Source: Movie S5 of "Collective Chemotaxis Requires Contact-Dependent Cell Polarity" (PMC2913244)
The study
The authors culture cranial neural crest cells from Xenopus embryos on fibronectin and test how the chemokine Sdf1 and contacts between cells affect their migration.

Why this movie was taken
To compare cells in a group with isolated single cells in a fixed-bead assay, in which a bead soaked in Sdf1 is held in place in silicone grease near the cells. Left panel, "group"; right panel, "single cells"; the "Sdf1" label at the bottom of each panel marks the side of the source. The caption does not name the markers; from related movies, green is probably membrane-GFP and red nuclear-RFP (yellow where they overlap). No inhibitor or mutant is mentioned. One picture every 5 min; no clock or scale bar is visible in the frames seen. The group sequence is played twice (second play labelled "repeat"), the single-cell sequence once. A white arrowhead added by the authors marks a cell to watch in the group.

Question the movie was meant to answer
How do movement, direction and protrusions of the cells change over time, in a group and in single cells, in the presence of an Sdf1 source?

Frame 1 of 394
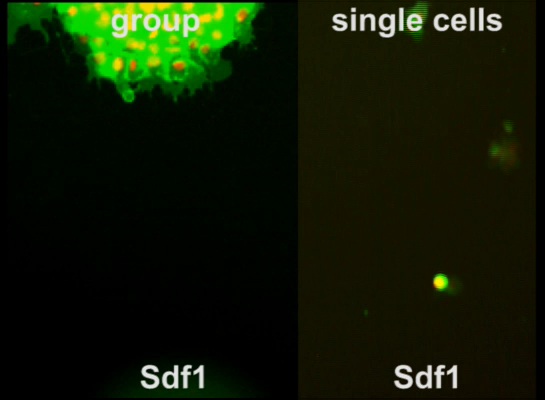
Cranial neural crest cells are migratory cells that leave the edge of the neural plate and travel through the embryo as loosely attached streams. On fibronectin they grip through integrins and crawl by pushing out Rac-driven actin lamellipodia. In other work, contact between two crest cells suppresses protrusions where they touch (contact inhibition of locomotion), so cells at a cluster's border extend mainly into free space. Sdf1 is sensed by the receptor Cxcr4, and the assay asks whether a cell can turn a fixed Sdf1 source into directed movement alone, or needs neighbours to polarise it first.

At the start, the group is a dense, cohesive sheet, with closely packed nuclei and membrane signal continuous between cells. Its border cells are already polarised outward: thin, ragged lamellae and small spikes reach onto bare fibronectin, both facing Sdf1 and along the flanks, so a bias toward the source cannot yet be judged. The ground between the group and the source is empty.

Among the single cells, the one farthest from the source, partly hidden by the label, is spread and elongated along the source axis, with a narrow end toward Sdf1. The brightest one lies much nearer, yet it is compact and round with no lamella, probably poorly spread or unattached. A small, blurred cluster sits at the side. One frame cannot show direction or speed.

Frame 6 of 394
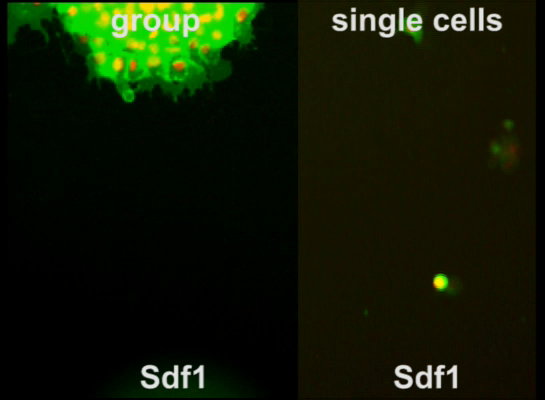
The group shows no measurable response to Sdf1 yet: every lamella and spike along its border keeps the same outline, and no nucleus has moved. Crest lamellipodia normally remodel within minutes, so an edge this unchanged means the opening picture is being held on screen, and it should not be read as cells that have stopped crawling.

The single cells have advanced by one picture. The cell farthest from the source draws in its far end while its narrow end toward Sdf1 stays put, so its body shifts a fraction of a cell length toward the source: a crawling cell pulling up its rear, not yet proof of attraction. Nuclear signal becomes somewhat clearer in the small cluster at the side, which could reflect slight shape change or a change in focus. The bright cell nearest the source stays round and in place, without a visible lamella. It is probably weakly attached or not polarised, but a dying or dividing cell could look the same, so it is not yet evidence that single cells fail to sense Sdf1.

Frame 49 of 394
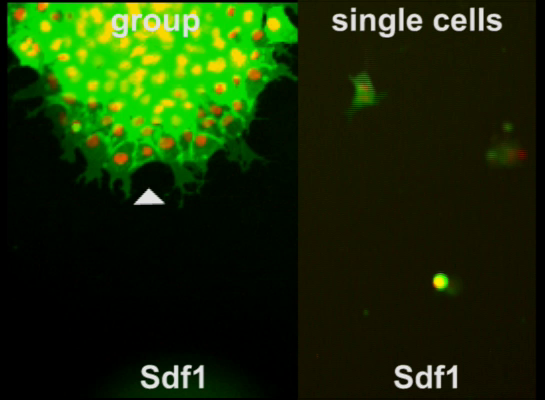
The group now advances collectively toward Sdf1: its front nuclei travel several nuclear diameters, and the leading cells largely keep their neighbours. Front lamellae repeatedly extend and withdraw as the cell bodies follow, so the earlier stillness was indeed a held picture. Fitting contact inhibition, broad protrusions point into free space. The flanks also spread, so outward dispersal probably adds to Sdf1 attraction.

At the arrowhead, the border has lost its lamella and become a smooth inward arc between two protruding neighbours. Retraction there, with tension between the flanking adhesions, is probable. The nuclei behind it still advance, perhaps helped by cell contacts.

The upper single cell is motile but less persistent: it stretches sideways, then along the source axis, then extends several processes, drifting sideways while gaining some ground toward Sdf1. Its brief doubling may be blended images rather than division. The round cell near the source never moves or spreads, so it is probably unattached or dead and a poor test of Sdf1 sensing.

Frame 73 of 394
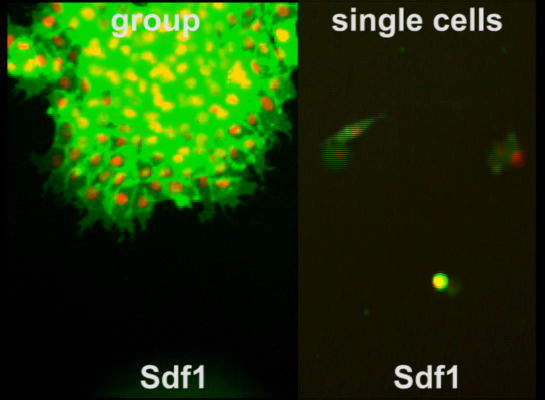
The group keeps advancing toward Sdf1 while its leading cells take turns protruding. The marked cell, with its smooth, lamella-free front, is not left behind: its nucleus moves forward with its neighbours as the inward arc becomes shallower. Protrusions then nearly enclose the gap, and finally this cell probably regains a ragged lamella and surges forward. Next to it, the cell on its other flank loses a broad lamella, leaving bright, bunched membrane, and its nucleus stalls. Rac-driven protrusion and myosin-driven retraction probably alternate locally, while adhesion to neighbours keeps the sheet moving.

The upper single cell also gains clear ground toward Sdf1 with some sideways drift, so single cells are not simply immobile. It keeps changing axis, then lies stretched obliquely with little progress; a fainter, rounder profile ahead is probably its next position, since the earlier doubling resolved into one cell. One track cannot separate weak chemotaxis from random walking. The side cluster only reshapes, and the round cell stays inert.

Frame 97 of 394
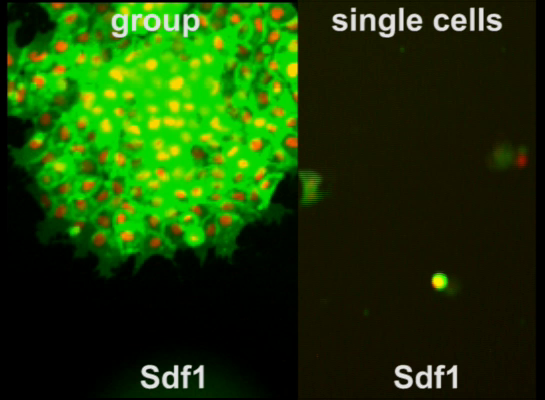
The bare patch at the leading edge turns out to be a cell entering mitosis, so what I called local myosin-driven retraction was probably mitotic rounding. This cell, beside the marked one, becomes a bright, smooth-edged sphere with its nuclear label condensed into a metaphase-like bar. The bar then tilts, and two bright bodies appear, one toward Sdf1 and one behind, probably separating daughters. Though rounded and without a visible lamella, the cell still moves forward with the front, probably carried by adhesion to its crawling neighbours, whose lamellae keep extending on both sides.

The group's front gains several nuclear diameters toward Sdf1 while its flanks widen and its margins loosen, with gaps opening behind the front. Dispersal therefore accompanies directed advance.

The upper single cell rounds up, then spreads and crawls obliquely, trailing a process. It gains real ground toward Sdf1 but drifts almost as far sideways, reaching the edge of view. The side cluster makes no net progress, and the round cell stays inert.

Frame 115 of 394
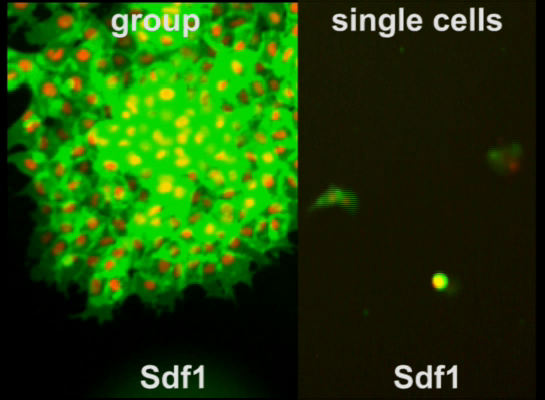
The dividing cell ends its rounded phase without breaking the leading edge. Its sphere disappears and flat lamella with small, closely spaced nuclei takes its place, so the daughters have probably respread on fibronectin and kept their contacts with neighbours. This supports the mitosis reading, though I cannot assign each daughter with certainty.

The whole group advances several more nuclear diameters toward Sdf1. The thick central mass moves forward along with the front, so the sheet is translocating as well as spreading at its margin. At the most advanced part of the front, a cell first sends out a narrow process, then a broad lamella, and nuclei follow. The bay at one flank fills in, perhaps because contact inhibition steers protrusions into free space.

The upper single cell reverses its sideways drift. It polarises into a tapered, then crescent-shaped cell with a trailing tail, yet moves mainly across the source axis with only a small gain. It can therefore polarise without neighbours, but its direction is poorly matched to Sdf1. The side cluster only reshapes, and the round cell stays inert.

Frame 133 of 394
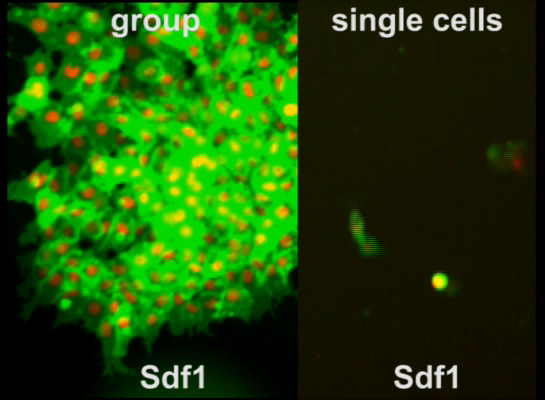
The group keeps translocating toward Sdf1. Front nuclei and the thick central mass both gain about three nuclear diameters, with some sideways shift, so the cells behind the edge move too rather than being left by a spreading rim. The most advanced leader drives a long, narrow process toward the source, and nuclei follow it. This persistence probably reflects Rac activity stabilised by Cxcr4 on a free edge already set by contacts, though neither is visible here.

Cohesion is dynamic: a gap opens several cells behind the front on one flank, then mostly narrows, probably as neighbours spread into it. The rear thins and becomes more porous. One cell at the rear flank becomes compact and bright, perhaps rounding for mitosis.

The upper single cell turns. It draws in its sideways tail, extends toward Sdf1 and elongates that way, gaining about as much ground as the group while still drifting sideways. My view that its direction poorly matches Sdf1 does not hold for this interval, though one turn could be chance. The side cluster and round cell make no progress.

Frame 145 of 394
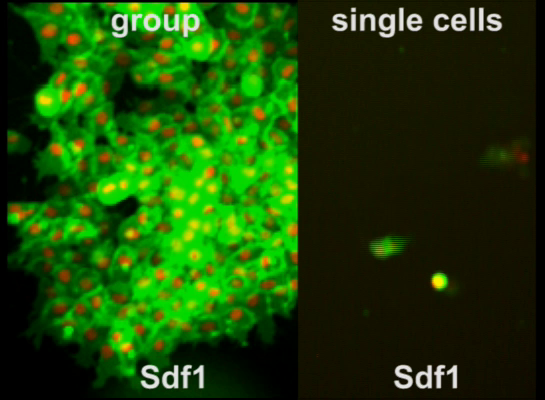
The group keeps moving toward Sdf1 by roughly two front-nuclear diameters, and the bodies of the leading cells catch up with their long process, which now looks shorter and broader: protrusion first, then the nucleus. Behind the front, cohesion loosens. A hole opens in the flank, then shrinks to a slit, while gaps widen toward the rear and the bright central mass thins so that individual cell outlines show, probably as piled cells flatten onto fibronectin.

The compact rear-flank cell becomes a smooth sphere with condensed nuclear label, strengthening the mitosis reading. At the hole's edge another cell shows a bar-like nucleus in bright, smooth membrane, probably also mitotic; rounding may have helped open that gap.

The upper single cell first completes its turn toward Sdf1: its rear tail retracts and its body and nucleus move up to the front, a gain of about half a cell length and nearly as much as the group makes. It does not sustain this. It becomes compact and then shifts sideways without further gain. Its polarity is therefore short-lived, perhaps lacking neighbours to stabilise it. The side cluster makes no advance and the round cell stays inert.

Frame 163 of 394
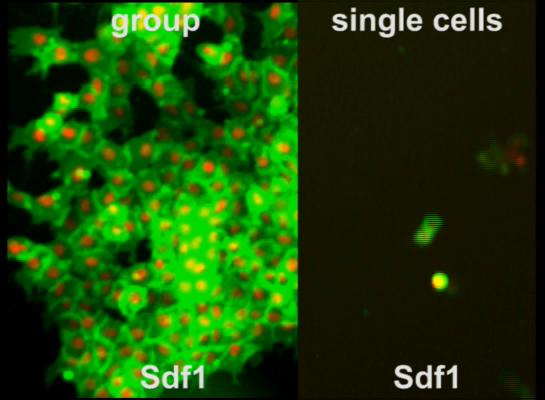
The dividing cells now complete mitosis while the group keeps moving. The rear-flank sphere keeps its metaphase-like bar, then splits into two bright bodies that separate and begin to respread with small protrusions, confirming division. The cell beside the hole also divides: its bar gives way to two bright bodies that move apart. A third cell, nearer the front, now looks compact and bright, perhaps rounding for mitosis.

The front reaches the limit of view toward Sdf1. The cells around the hole advance about three nuclear diameters, but the rear-flank daughters only about one. Undividing cells on the same flank also gain about three and slide past them, so the lag belongs to the dividing cell, probably because a rounded cell crawls poorly, rather than to the whole flank. The deeper rear lags too at first. This unequal advance probably stretches the tissue, widening rear gaps into a network of cells joined by narrow bridges, although more cells follow from behind.

The upper single cell moves sideways, then turns slightly away from Sdf1, losing ground. Its two-lobed outline is two blended positions. This favours poorly sustained direction over immobility, but it remains one track. A faint elongated cell appears near the source; the round cell stays inert.

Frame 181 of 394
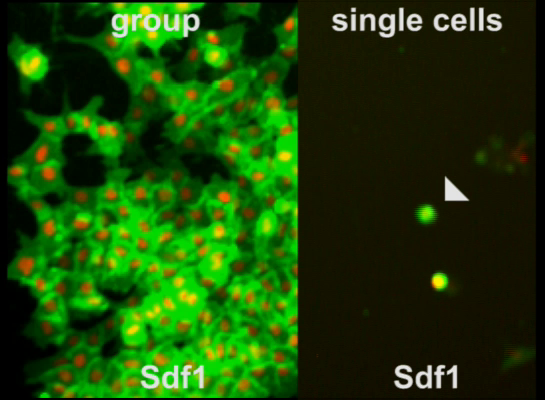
The group's tissue keeps flowing toward Sdf1. The thick central mass gains about three nuclear diameters, and cells fill the ground that was still bare ahead of it. The rear pays for this advance: the strands separating holes break or thin, so the porous network becomes a ring of cells around a large gap. Ring cells put broad lamellae and fine spikes into this free space, even backward, as contact inhibition predicts. One rear cell, now nearly cut off, rounds into a sphere with a bar-like or paired nucleus, probably mitotic; loss of spreading may have helped it fall behind. The suspected third mitotic cell, carried forward, now also shows a bar-like nucleus.

Among the single cells, the two-lobed outline resolves into one rounded cell, now arrowed, confirming blended positions. It shows no lamella and slips about one cell diameter away from Sdf1. The profile near the source proves to be a spread, elongated cell edging away from Sdf1, so being near the source does not guarantee attraction.

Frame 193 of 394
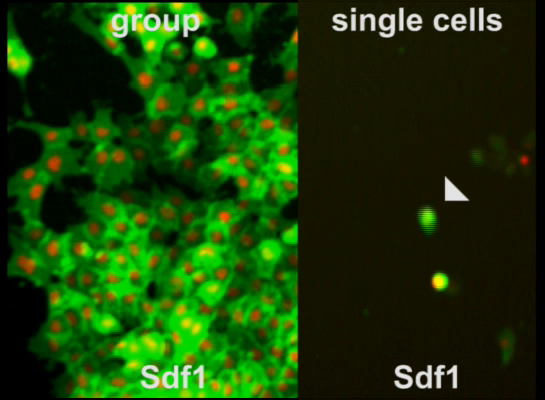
The front mitosis now completes inside the moving group: the bar-like chromosome mass in the rounded cell splits into two bright bodies lying roughly along the source axis, a probable anaphase, which then merge visually into the crowded bright mass. The tissue around it still flows toward Sdf1 by two to three nuclear diameters, so division does not halt its neighbours. Gaps at the forward flank close as lamellae meet, whereas at the rear the ring opens into the gap behind the central mass. Its cells flatten and spread there, still linked by thin sheets. The nearly cut-off rear cell loses its round shape, draws out a thin process and moves away from the group, probably dispersing after mitosis, though I cannot confirm two daughters.

The arrowed single cell becomes oval along the source axis and shifts slightly toward Sdf1, less than one diameter and partly blurred by blended images. The cell near the source turns from lying sideways to a spindle along the source axis, yet edges sideways and slightly away. Alignment with the axis is therefore not yet attraction.

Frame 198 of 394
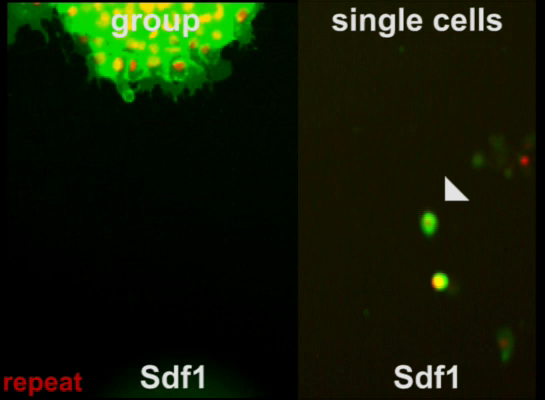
The group has not retreated: its final picture is held, then its sequence restarts, as "repeat" shows. The jump does set start against end. At first a dense cluster with ragged border lamellae faces bare fibronectin. By the end of the first play, crest cells had covered nearly all the visible ground to the Sdf1 side, more than twenty nuclear diameters away. Many more nuclei were then in view, probably mainly because cells followed in from outside the view and piled cells flattened, with the few divisions seen adding some. From here the two panels no longer match in elapsed time.

The single cells continue their first play. The arrowed cell stays a smooth oval without a lamella and shifts only a fraction of its length toward Sdf1, too little to call chemotaxis. Its rounded shape suggests weak spreading or polarity at this moment. The spindle cell near the source keeps its axis and makes no clear advance. The side cluster and round cell stay put.

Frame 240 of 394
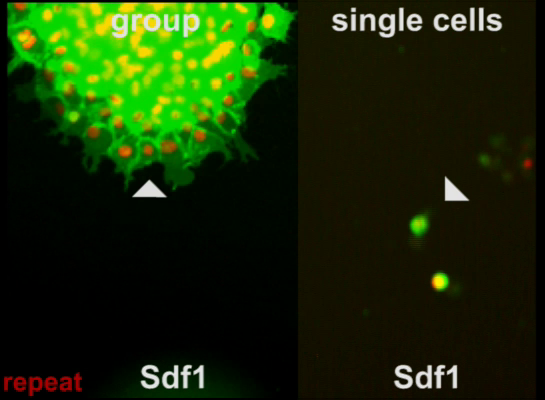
The replay is the same recording, not a second test, but it shows how the group's edge works. Front crest cells advance about six nuclear diameters toward Sdf1 while their nuclei keep nearly the same order. Their lamellae turn over much faster, as broad sheets fork into narrow processes, shrink and re-form. At the arrowhead, the small-nucleus cell loses its ragged protrusions late, leaving the inward arc, yet its nucleus keeps pace. Steady transport despite short-lived protrusions suggests that neighbours share traction through their adhesions.

The arrowed single cell stays a smooth, rounded cell without a lamella until the end of this stretch, by then for nearly an hour at one picture per 5 min. It shifts toward Sdf1 by about one cell diameter, pauses, then gives nearly all of it back, so a cell that has lost its protrusions makes no net headway alone. Its nucleus stays single and uncondensed, so mitosis is an unlikely cause; probably its polarity has collapsed and nothing re-sets it, though weak attachment and passive drift could look alike. Only at the end does a faint process appear, on its rear side, away from the source. The spindle cell near the source bends and leaves the view sideways. The side cluster barely changes, and the round cell stays inert.

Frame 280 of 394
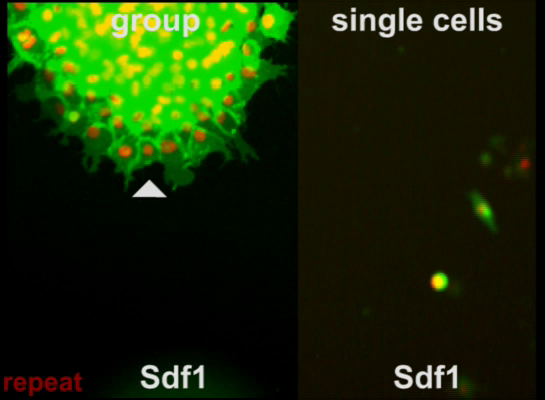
The arrowed single cell regains a motile shape, but it does not use it to approach Sdf1. From compact, it stretches, bunches up, puts out a short process and ends as a slender spindle with its nucleus in the middle and both ends tapered, so neither is clearly the front. It travels about three cell diameters sideways, zigzagging slightly along the source axis and ending a little farther from Sdf1. The two-lobed outlines on the way are blended positions, since one cell emerges each time. So it can adhere, elongate and crawl alone, which makes lost motility a poor explanation; probably its polarity is re-set repeatedly without neighbours to fix it. Its path also brings it nearer the side cluster; attraction between crest cells, known from other work, is possible, but so is chance.

A faint cell profile reappears beside the source, perhaps the spindle cell returning. The round cell and side cluster make no progress. The group is a held picture at the arrowed, lamella-free front cell, not stalled migration.

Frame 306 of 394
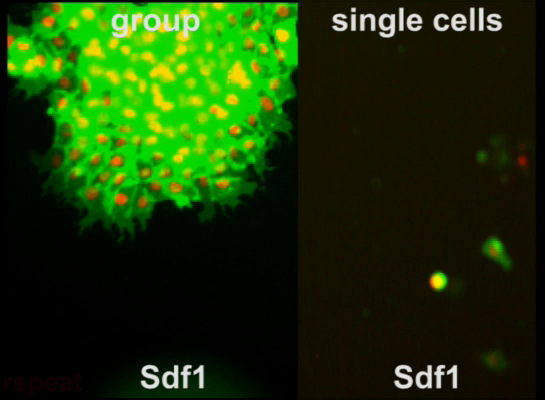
The arrowed single cell now moves toward Sdf1, by about one spindle length with little sideways drift. It gains ground over three successive pictures, about 15 min, as its body advances and its rear process is drawn in; it then slows and nearly pauses, with a tapered process pointing obliquely toward the source. It can therefore make directed-looking runs alone, but one run cannot separate weak Cxcr4-guided attraction from chance. It also leaves the side cluster behind, weakening the attraction to crest cells I suggested. The cell beside the source returns to view, yet moves sideways and away from Sdf1. The round cell stays inert.

In the replayed group, front nuclei gain about four diameters. The marked cell keeps pace throughout its smooth, lamella-free phase, which lasts some 20-30 min, then rebuilds small projections and finally a ragged lamella facing the same way as before. Its neighbour withdraws a broad lamella only at the end, entering the rounding that earlier led to division. Local protrusion can thus lapse without stopping advance, probably because cell adhesions transmit neighbours' traction.

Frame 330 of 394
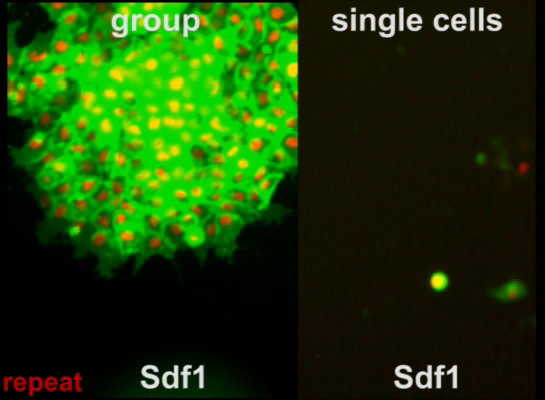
The front mitosis now reads step by step: the rounded cell lines up its chromosomes as a metaphase bar lying across the source axis, the bar tilts, and two bright bodies then lie one ahead of the other, as expected in anaphase. Throughout, it shows no broad lamella but travels with the front, while its neighbours extend lamellae on both sides. Its neighbours probably tow it through adhesions, because in other cell types mitosis weakens the grip on matrix but strengthens adhesion to adjacent cells (PMC10104879). The front nuclei gain about four diameters, and the central mass follows and loosens along its flanks.

The arrowed single cell continues its run toward Sdf1. It stretches into a thin spindle, its body moves forward, then it fans out and ends lying across the source axis. It gains slightly more than a cell length, with less sideways drift. Two consecutive runs make weak attraction somewhat more plausible, but the final turn again shows unstable polarity. The cell beside the source instead leaves sideways, and the round cell stays inert.

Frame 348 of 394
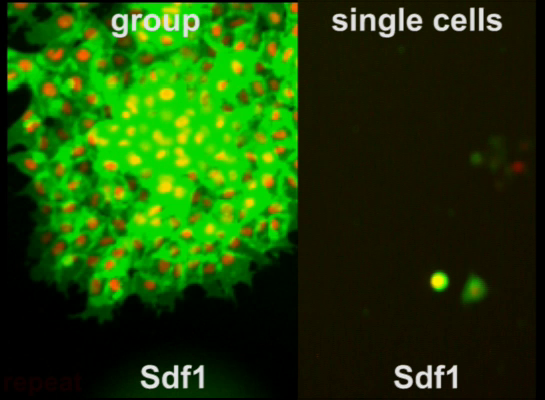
The lone cell that had made two runs toward Sdf1 now crawls across the source axis instead. It spreads a broad, fan-shaped lamella sideways, its body and nucleus catch up, and the trailing tail shortens until the cell is compact. It travels roughly one cell length with almost no gain toward the source, which weakens the attraction I thought more plausible after those runs. Since it builds a clear front and rear alone, what it probably lacks is stable alignment of that polarity with Sdf1. Its path leads toward the inert round cell, perhaps by chance.

In the replayed group, front nuclei and those deep in the central mass advance alike, about three to four diameters, so the tissue moves as a unit. The mitotic sphere disappears early; flat lamella and small, closely spaced nuclei replace it, probably respread daughters still held by neighbours. At the most advanced corner, a narrow process comes first, then a broad lamella, and nuclei follow.

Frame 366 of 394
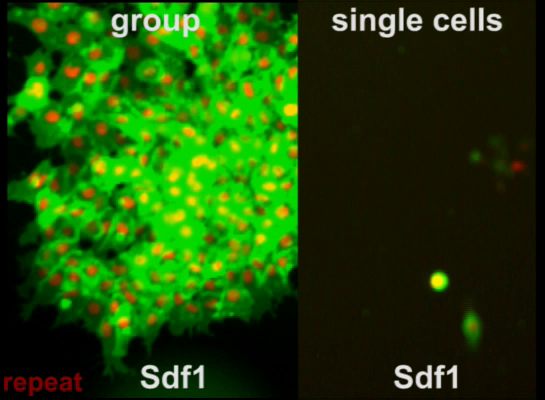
The lone cell re-aims its polarity and makes a third run toward Sdf1. The compact cell first elongates obliquely toward the source, its rear shortens as the body moves forward, then it stretches again into a spindle along the source axis. It gains roughly one spindle length with almost no sideways drift. The inert round cell is left behind, so attraction to it seems unlikely. My previous note leaned too far toward chance: three runs make weak Cxcr4-guided attraction without neighbours plausible, though the long sideways spells between them still suggest its polarity is poorly stabilised.

In the replayed group, front nuclei gain about three diameters and the central mass slightly less. The leader's narrow process lengthens toward Sdf1 ahead of its nuclei. A gap opens several cells behind it on one flank, then breaks into smaller spaces, probably as neighbours spread in. At the rear flank, the cell that divided in the first play starts to round up, while cells around it loosen.

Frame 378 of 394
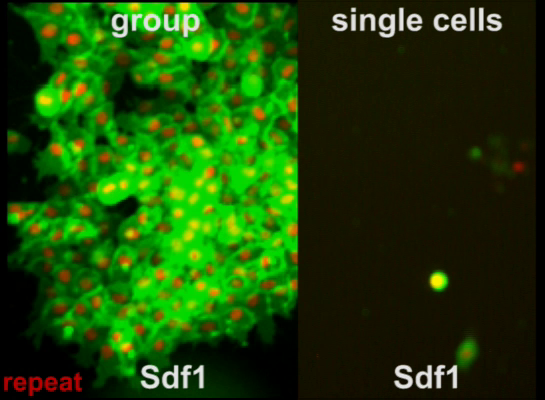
The lone cell extends its third run toward Sdf1 by roughly two-thirds of a spindle length, with little sideways drift. It first stretches obliquely toward the source, then its rear shortens and it ends as a tilted oval with its nucleus advanced. Keeping the same heading for longer makes weak Cxcr4-guided attraction without neighbours more plausible, though this is still one track. The round cell stays inert.

In the replayed group, front and central nuclei both gain about two diameters, and the leader's long process becomes shorter and broader as nuclei approach it. On the flank, a cell rounds up and its chromosomes form a metaphase-like bar at the same step as a hole opens beside it. The bar then swings round, probably by spindle rotation, while the hole narrows. Mitotic rounding may therefore help open the gap, though the recording is too coarse to show which came first. The rear-flank cell also becomes a smooth sphere with a bar-like nucleus and lags, while gaps widen behind it.

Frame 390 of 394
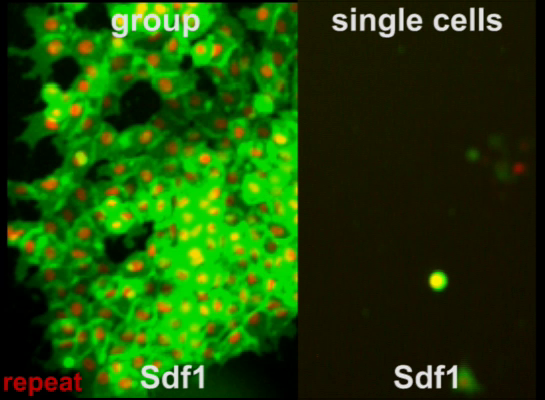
The lone cell holds its third run toward Sdf1, gaining nearly another cell length with little sideways drift. It stretches along the source axis, then broadens into a tapered wedge with its wide side toward the source, probably a spreading front with a trailing rear. Its polarity can thus stay aligned without neighbours for a while, which further favours weak attraction, though still in one track. The round cell remains inert.

In the replayed group, front and central nuclei advance two to three diameters while two mitoses finish behind them. Beside the flank hole, the bar gives way to two bright bodies roughly along the source axis, probably separating daughters. The rear-flank sphere also splits, and its daughters begin to respread with hardly any advance. The flank hole now reopens and widens; since cells ahead of it outpace the dividing cell, unequal traction probably enlarges it, beyond any effect of rounding alone. The rear gap also opens, leaving a thinly connected ring of flattened cells.

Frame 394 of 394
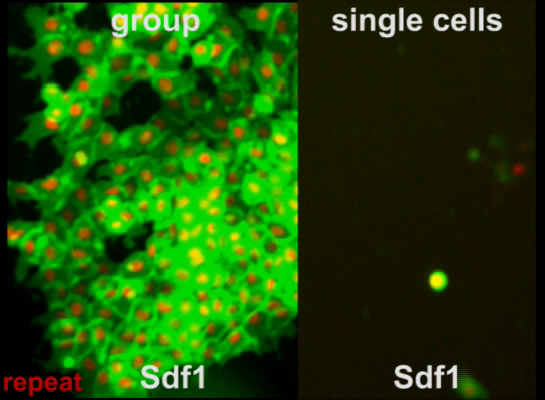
The lone cell takes one more small step in its third run: it lengthens obliquely, its nucleus edges toward Sdf1 by a fraction of a cell length with similar sideways drift, and its front end reaches the limit of view. Striped, blended outlines make the exact gain uncertain. The side cluster barely reshapes and the round cell stays inert. In the group no nucleus or lamella moves, so its picture is held, not stalled.

Across the movie, group nuclei and the lone cell move at about the same speed, close to one nuclear diameter per 5 min picture, but nearly all of the group's movement points at Sdf1, against less than half of the lone cell's path. The lone cell gained ground early, spent almost two hours rounded or moving sideways and back, then gained again. This fits contacts stabilising a polarity that Cxcr4 signalling then biases, rather than single cells being immobile or blind to Sdf1. With few lone cells, no Sdf1-free control here and no view of Rac or Cxcr4, the mechanism remains an inference.

